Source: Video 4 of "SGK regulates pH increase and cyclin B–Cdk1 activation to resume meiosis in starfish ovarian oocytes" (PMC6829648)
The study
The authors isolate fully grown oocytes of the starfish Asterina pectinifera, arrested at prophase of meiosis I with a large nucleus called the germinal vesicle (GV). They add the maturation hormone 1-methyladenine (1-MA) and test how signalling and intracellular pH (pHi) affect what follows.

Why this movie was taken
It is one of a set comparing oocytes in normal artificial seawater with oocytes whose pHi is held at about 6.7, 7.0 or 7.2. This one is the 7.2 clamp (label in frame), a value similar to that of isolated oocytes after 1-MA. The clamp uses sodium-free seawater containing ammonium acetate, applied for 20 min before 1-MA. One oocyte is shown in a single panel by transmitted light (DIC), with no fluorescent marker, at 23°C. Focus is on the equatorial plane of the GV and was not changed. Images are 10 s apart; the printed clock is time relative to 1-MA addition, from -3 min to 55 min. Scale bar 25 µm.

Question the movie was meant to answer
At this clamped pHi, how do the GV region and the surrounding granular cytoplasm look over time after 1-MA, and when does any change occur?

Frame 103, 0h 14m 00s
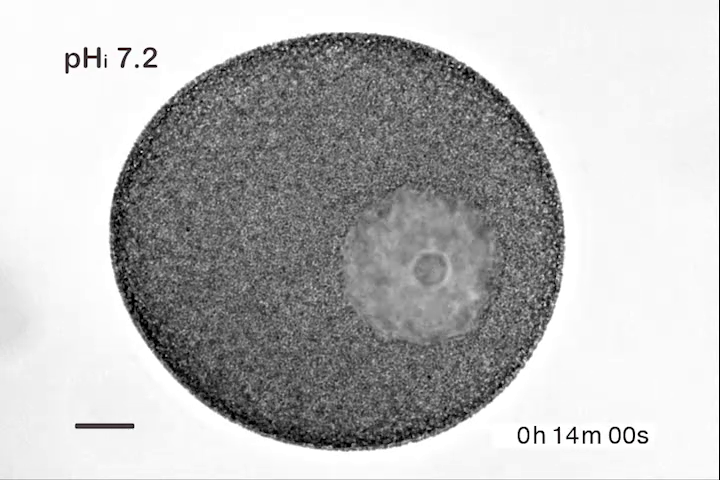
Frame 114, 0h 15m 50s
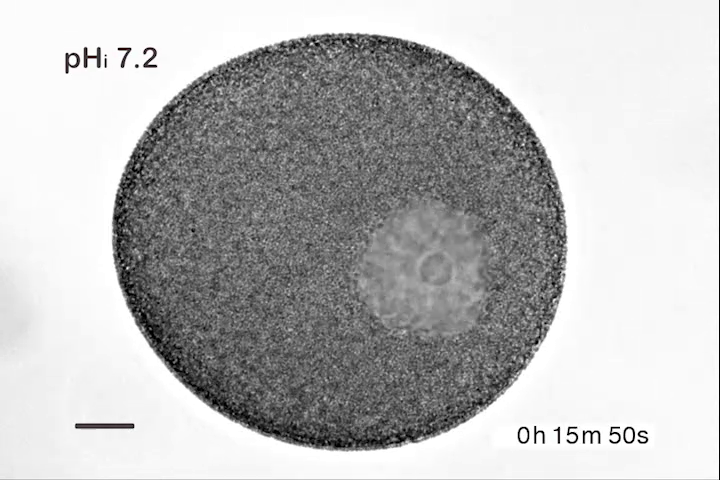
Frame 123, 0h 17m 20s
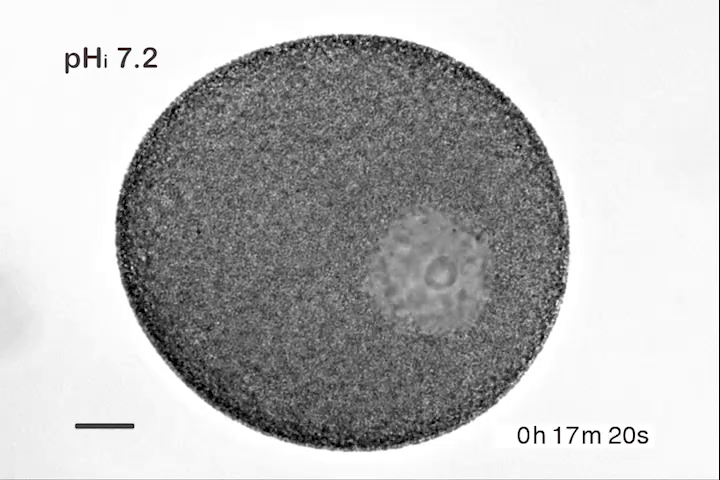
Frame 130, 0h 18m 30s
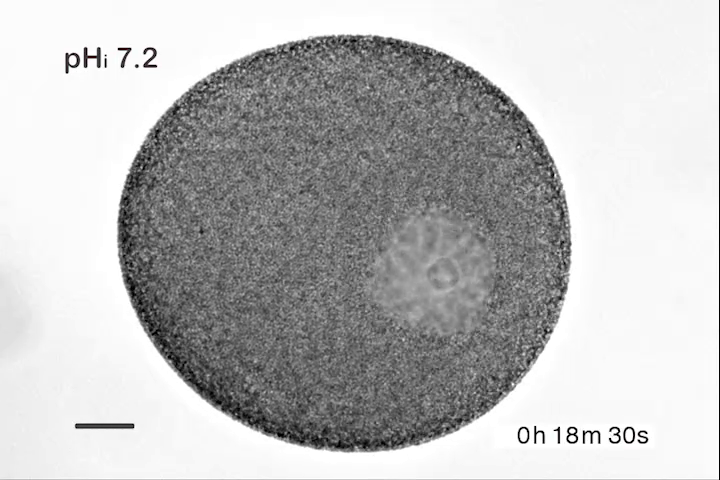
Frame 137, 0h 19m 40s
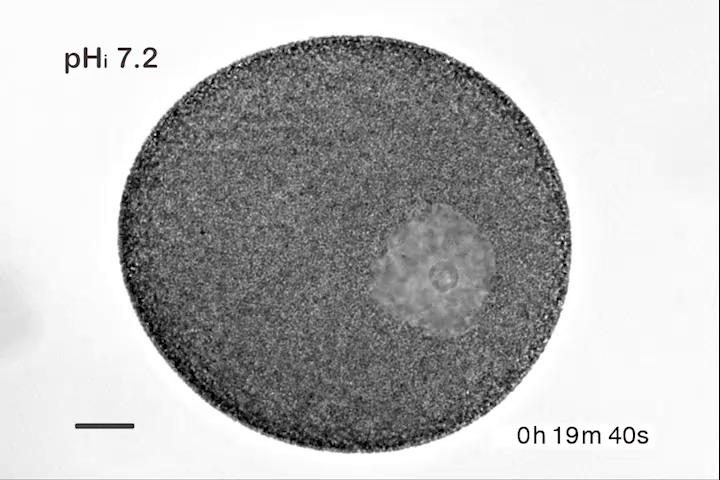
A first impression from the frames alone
Nucleolus hollows from the core outward, leaving a full-diameter shell that outlasts the envelope by 9-10 min. Seen: the nucleolus is a solid, high-contrast body at 12 min 30 s. It begins to lose contrast with envelope failure (13 min 00-20 s), becomes a pale core in a darker ring by about 16-17 min, then a thin outline with a speckled interior at about 20 min. Its outline is gone by 23 min 30 s. Diameter stays near 13-14 µm until it disappears, so it does not dissolve by shrinking from its surface. Established: Cdk1 disperses nucleoli at M phase. Inference: core and shell may be separate phases with different stability, or a peripheral layer may persist as a scaffold while the interior loses mass or takes up cytosol. Because fading starts with envelope loss, cytoplasmic entry or dilution of nuclear factors could be the trigger, rather than kinase activity alone.

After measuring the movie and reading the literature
Egg-cell nucleolus turns into a fading ring
In all four starfish egg cells filmed, the dark round nucleolus turns pale in the middle and lingers as a ring for minutes after the nuclear wall breaks, but the images cannot tell a real hollow shell from the optical edge of a body that is fading evenly.

What decides this finding is missing: no focus series or nucleolar marker exists for these minutes. The paper's Z-stacks (Fig. S4) were taken 34-83 min after breakdown, when the nucleolus has gone.

What is seen is solid. In 4 of 4 oocytes, one per condition, the dark nucleolus becomes a pale-centred ring after the germinal vesicle rim is lost. The core is brighter than the nucleoplasm around it in 0 of 204 sampled frames before rim loss, and in 56 of 73, 24 of 42, 43 of 77 and 24 of 58 frames after it. At pHi 7.2 the outline can be followed for about 10 min after the rim, as the first reader said; about 5 min in seawater and 12 min at pHi 7.0. The spread cannot be tied to pH with one cell each.

Two parts of the claim need narrowing. The first loss is a general fade, to about half at most radii, and only then does contrast vanish from the centre outward. The diameter holds at about 14 um only until frame 128, then falls to about 11 um by frame 152.

Whether a shell exists is undecided. Centre-first clearing favours it, and a simulated clear-cored shell resembles the data. However, when I tested a uniform body with higher index but less scattering than nucleoplasm, it also gave a bright core and dark ring. That fit needs 8-12 um of defocus and makes the halo too bright, but the simulation is bright-field, not DIC, so it is not excluded. Other evidence against a shell: a weak pale centre precedes breakdown, ring contrast beats its earlier maximum in only 5 of 42 seawater frames, Fig. S3 shows a ring-like nucleolus in an unstimulated oocyte, and refocusing alters the ring at pHi 6.7. I put true core-first clearing at about 45% and even fading with an optical outline at about 40%.

The trigger is untested. Fading follows rim loss by 0.5-1 min at pHi 7.2 and 7.0, is nearly simultaneous in seawater and cannot be timed at 6.7. Dilution and kinase entry both fit.

The source paper never mentions the nucleolus. The nearest paper opened, PMC5788506, already labels a disassembling starfish nucleolus after envelope breakdown; ordered loss of nucleolar proteins (PMC8823707) and a human nucleolar rim (PMC7397901) are also known. What remains is the radial sequence. The searches cover openly licensed papers only.

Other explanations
1. Even fading, with the edge outlined by optics: about 40%. For: a check simulation; initial fade is general; Fig. S3 shows an unstimulated pHi 6.7 oocyte with a pale ring-like nucleolus; pale centre exists before GVBD. Against: halo too bright, large defocus needed, 0 of 204 pre-GVBD frames with core above background. 2. Axial drift of a still-solid body: about 10%. For: ring sharpness jumps at the pHi 6.7 refocus 142/143 and blurs at 163. Against: solid through the earlier refocus at 46/47; sharp specks in the core at frames 137-152; same stage in 4 of 4. 3. Surface dissolution from the start: about 5%; edge fixed for about 5 min in the main movie, though later shrinkage is real (main, pHi 7.0). 4. Cause of fading: rim loss precedes it by about 0.5-1 min in main and pHi 7.0. In ASW the rim is visible to frame 100-101 by eye and contrast passes 80% at 102-104, so nearly together. pHi 6.7 cannot be timed. Dilution and Cdk1 entry both fit. 5. pH effect on lifetime: outline about 5 min in ASW (to about frame 131), 10 at 7.2, about 12 at 7.0; n=1 each, untestable.

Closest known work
PMC5788506 (opened, keyword passages): nearest. Live starfish oocytes, Fig. 1 legend marks a 'disassembling nucleolus' during chromosome congression after NEBD. Same: starfish nucleolus still present minutes after the envelope breaks. Left as new: the disc-to-ring sequence, its radial timing and late shrinkage; I could not see its figure. PMC8823707 (opened, passages): on mitotic entry nucleolar and pre-rRNA processing factors leave chromatin earliest and in waves, before NEBD. Same: ordered nucleolar loss. Differs: chicken cells, proteomics, no shell; and loss begins earlier relative to NEBD than the visible fading here. PMC7397901 (opened, passages): human nucleoli have a rim subcompartment with its own proteins; gives a candidate shell, not shown in oocytes. PMC7028370 and PMC6080919 (opened, no 'nucleol' match): starfish NEBD. PMC9813255 and PMC8082495 (abstracts only): NOL10 skeleton; fibrillarin in mouse oocyte nucleoli.

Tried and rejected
Display rescaling: rejected for the main movie. Constant diameter to the end: rejected. My own claim that no uniform body can give bright core plus dark ring: rejected by a check. Automatic rim timing in ASW and pHi 6.7: unreliable; ASW replaced by eye. In pHi 6.7 the core pales at frames 118-121 while a defocused dark rim remains, which would put fading before envelope loss; it counts against rim loss as trigger but is unusable because focus was off the equator until frame 143. pH dependence of lifetime: dropped, n=1 per condition.

